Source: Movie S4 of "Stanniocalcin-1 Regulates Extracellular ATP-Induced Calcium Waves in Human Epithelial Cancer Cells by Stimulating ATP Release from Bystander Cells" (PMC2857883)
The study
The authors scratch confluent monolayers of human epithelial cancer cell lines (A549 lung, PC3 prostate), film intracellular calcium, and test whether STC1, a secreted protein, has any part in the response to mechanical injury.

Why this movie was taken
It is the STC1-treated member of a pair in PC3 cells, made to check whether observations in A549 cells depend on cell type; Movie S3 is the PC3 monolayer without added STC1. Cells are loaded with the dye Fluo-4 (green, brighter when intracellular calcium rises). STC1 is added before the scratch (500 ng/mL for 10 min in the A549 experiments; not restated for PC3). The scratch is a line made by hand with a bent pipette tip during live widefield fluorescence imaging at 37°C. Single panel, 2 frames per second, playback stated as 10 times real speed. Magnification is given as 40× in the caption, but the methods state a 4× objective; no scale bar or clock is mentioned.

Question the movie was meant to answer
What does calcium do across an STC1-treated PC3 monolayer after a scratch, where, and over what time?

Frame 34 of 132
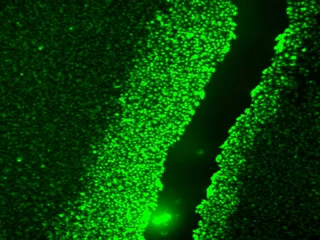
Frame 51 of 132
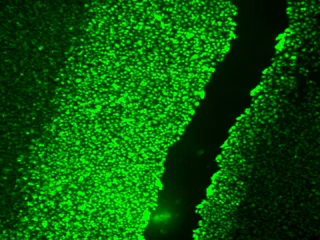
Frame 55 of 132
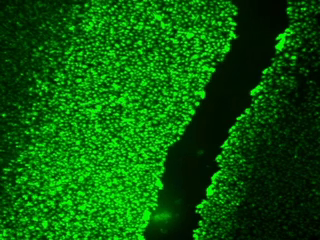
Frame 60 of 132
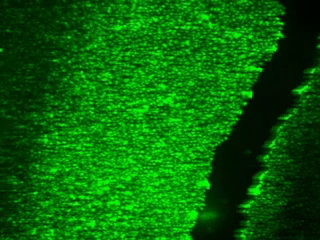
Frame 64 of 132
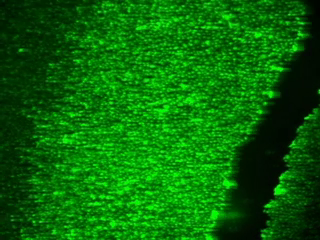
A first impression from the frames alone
The front bursts out, slows, then speeds up again as it gets farther from the wound. Seen: several rows respond within about 1.5 s, the front then slows to about one row per second, and later reaches about two rows per second and holds that over tens of rows. The renewed speed begins before the dish is moved. Established: diffusion from a single source keeps slowing. Inference: there are probably two stages. Fluid pushed by the tip or direct stretch would produce the burst. A second carrier, either drifting medium or ATP-triggered ATP release that takes seconds to build up, would then take over. A delay of several seconds before regeneration would be informative in itself.

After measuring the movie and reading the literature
Wound calcium front speeds up on one side
In one film, the calcium signal on one side of a scratch jumps outward, slows, then nearly triples its speed while the other side stalls, a pattern that moving culture medium could explain but that was not tested directly.

When a cell sheet is scratched, torn cells spill ATP and the survivors answer with a rise in calcium. From one spill into still fluid, the front should only slow. In this film, on one side of one wound, it does not.

What is seen. With frames registered to the cells, the left front jumps about 38 px within 2 s, slows to 2.0 px/frame at frames 24-32, then climbs to 4.3 before the dish moves and 5.5 at frames 55-72. All three row bands and all four thresholds agree, as do onsets of cell-sized blocks. The speed is not held, as the first reader said: it falls to 1.9 by the end. In the burst a band of cells lights nearly together, which suits pushed fluid or stretch better than a travelling wave (inference). On the right the front stalls near 20-28 px while the left passes 150 px.

What is untested. Nobody measured fluid speed at the height of the cells, frame timing cannot be checked, and I ran no relay model. The cause is therefore inference.

I favour drifting medium with shear, at about 0.55. A relay should not know left from right; drift would. A model with one release, diffusion and shear, and no relay, fits both sides with one parameter set (8.4 and 2.2 px), and still diffusion and uniform drift do not. But it is the best of 384 post hoc fits; it lacks the burst, is too fast in the slow phase, and keeps accelerating when the real front slows. The haze in the wound lies to the left, but may have been left there by the tip; one particle's haze is ambiguous, and its single shift is to the right. Drift plus relay remains open at about 0.2.

Other movies. None of three measured repeats the whole sequence. The A549 film with STC1 has a sustained left front and a stalled right one, without a burst. In the two films without added STC1, thresholded fronts slow on both sides, but one side is cut by the field edge, and in the PC3 control a faint rise spreads far to the left below threshold. So I cannot tie re-acceleration to STC1.

The paper plots A549 distance every 10 s, with a near-straight STC1 curve; PC3 is not plotted and neither asymmetry nor flow is discussed. Flow-carried wound signals are known in plants. The pattern is real in this film; its probable cause is ordinary, and it is a caution for comparing wave distances after hand scratches.

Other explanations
1. Relay (ATP-triggered ATP release) working with drift: not excluded and not modelled; about 0.2. For: the paper finds STC1 doubles ATP in A549 medium; the front travels far. Against: nothing here requires it.
2. Relay alone, delayed by seconds: about 0.1. Against: a relay in a uniform sheet should act on both sides, yet the right stalls at about 20-28 px; speed rises gradually and then falls. The two sides may differ in cell state, which was not tested.
3. Uneven frame interval: about 0.07; cannot be tested from the file. A full explanation would need the same change on both sides and a larger fall in rise time.
4. Single-source diffusion in still medium: under 0.03; misses the left front by over 100 px.
5. Stage motion, vignetting or threshold artefact: about 0.03; the speed-up begins with the stage still, at all thresholds and bands and in block onsets. Stage motion may add to the peak after frame 56.
Late slowing may be dilution or flow turning near the well wall: front tilt changes from -0.45 to -0.11 and a bright arc enters at frame 128. Inference.

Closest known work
Nearest opened: PMC6872641 (passages), a model of a wound substance spread by shear flow plus diffusion with a threshold response in plant xylem. Same mechanism class. Differs: plant tube, and its leading edge gradually slows, so it does not predict acceleration. 
PMC5640625 (opened, a check, passages): astrocyte wave fast near (22.6 µm/s), slower far (about 9 µm/s), far part by diffusing ATP without relay. Also two stages, but opposite order of speed.
PMC5982755 (opened, a check, passages): scratch in breast cancer cells, ATP and P2Y2 dependent, with kymographs; no re-acceleration in the passages read.
Abstracts only: PMC9586480 (bulk flow and diffusion drive plant wound calcium waves), PMC5874059 (flow speeds cAMP waves in Dictyostelium), PMC13738708 (endothelial wound front that slows and stops).
Left as new: only the speed profile, with one-sided re-acceleration, in one scratched animal monolayer. The search covered abstracts in the open part of PubMed Central.

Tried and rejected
Skimage phase correlation failed and was replaced. A first, coarser model run gave fits of 14 px or worse. Still diffusion and uniform drift rejected against both sides. The first S2 measure showed a false 30 px burst caused by a bright clump; clear rows removed it. Cell pitch unresolved. S2 scale-bar label unreadable. Background maps show no plume ahead of the front. Debris stuck from frame 18, so it gives no fluid speed, and its haze asymmetry is weak evidence. My first report said the movies without STC1 only slow down; narrowed, because the faint far spread in S3 left was below threshold and S1 right is cut by the field edge.

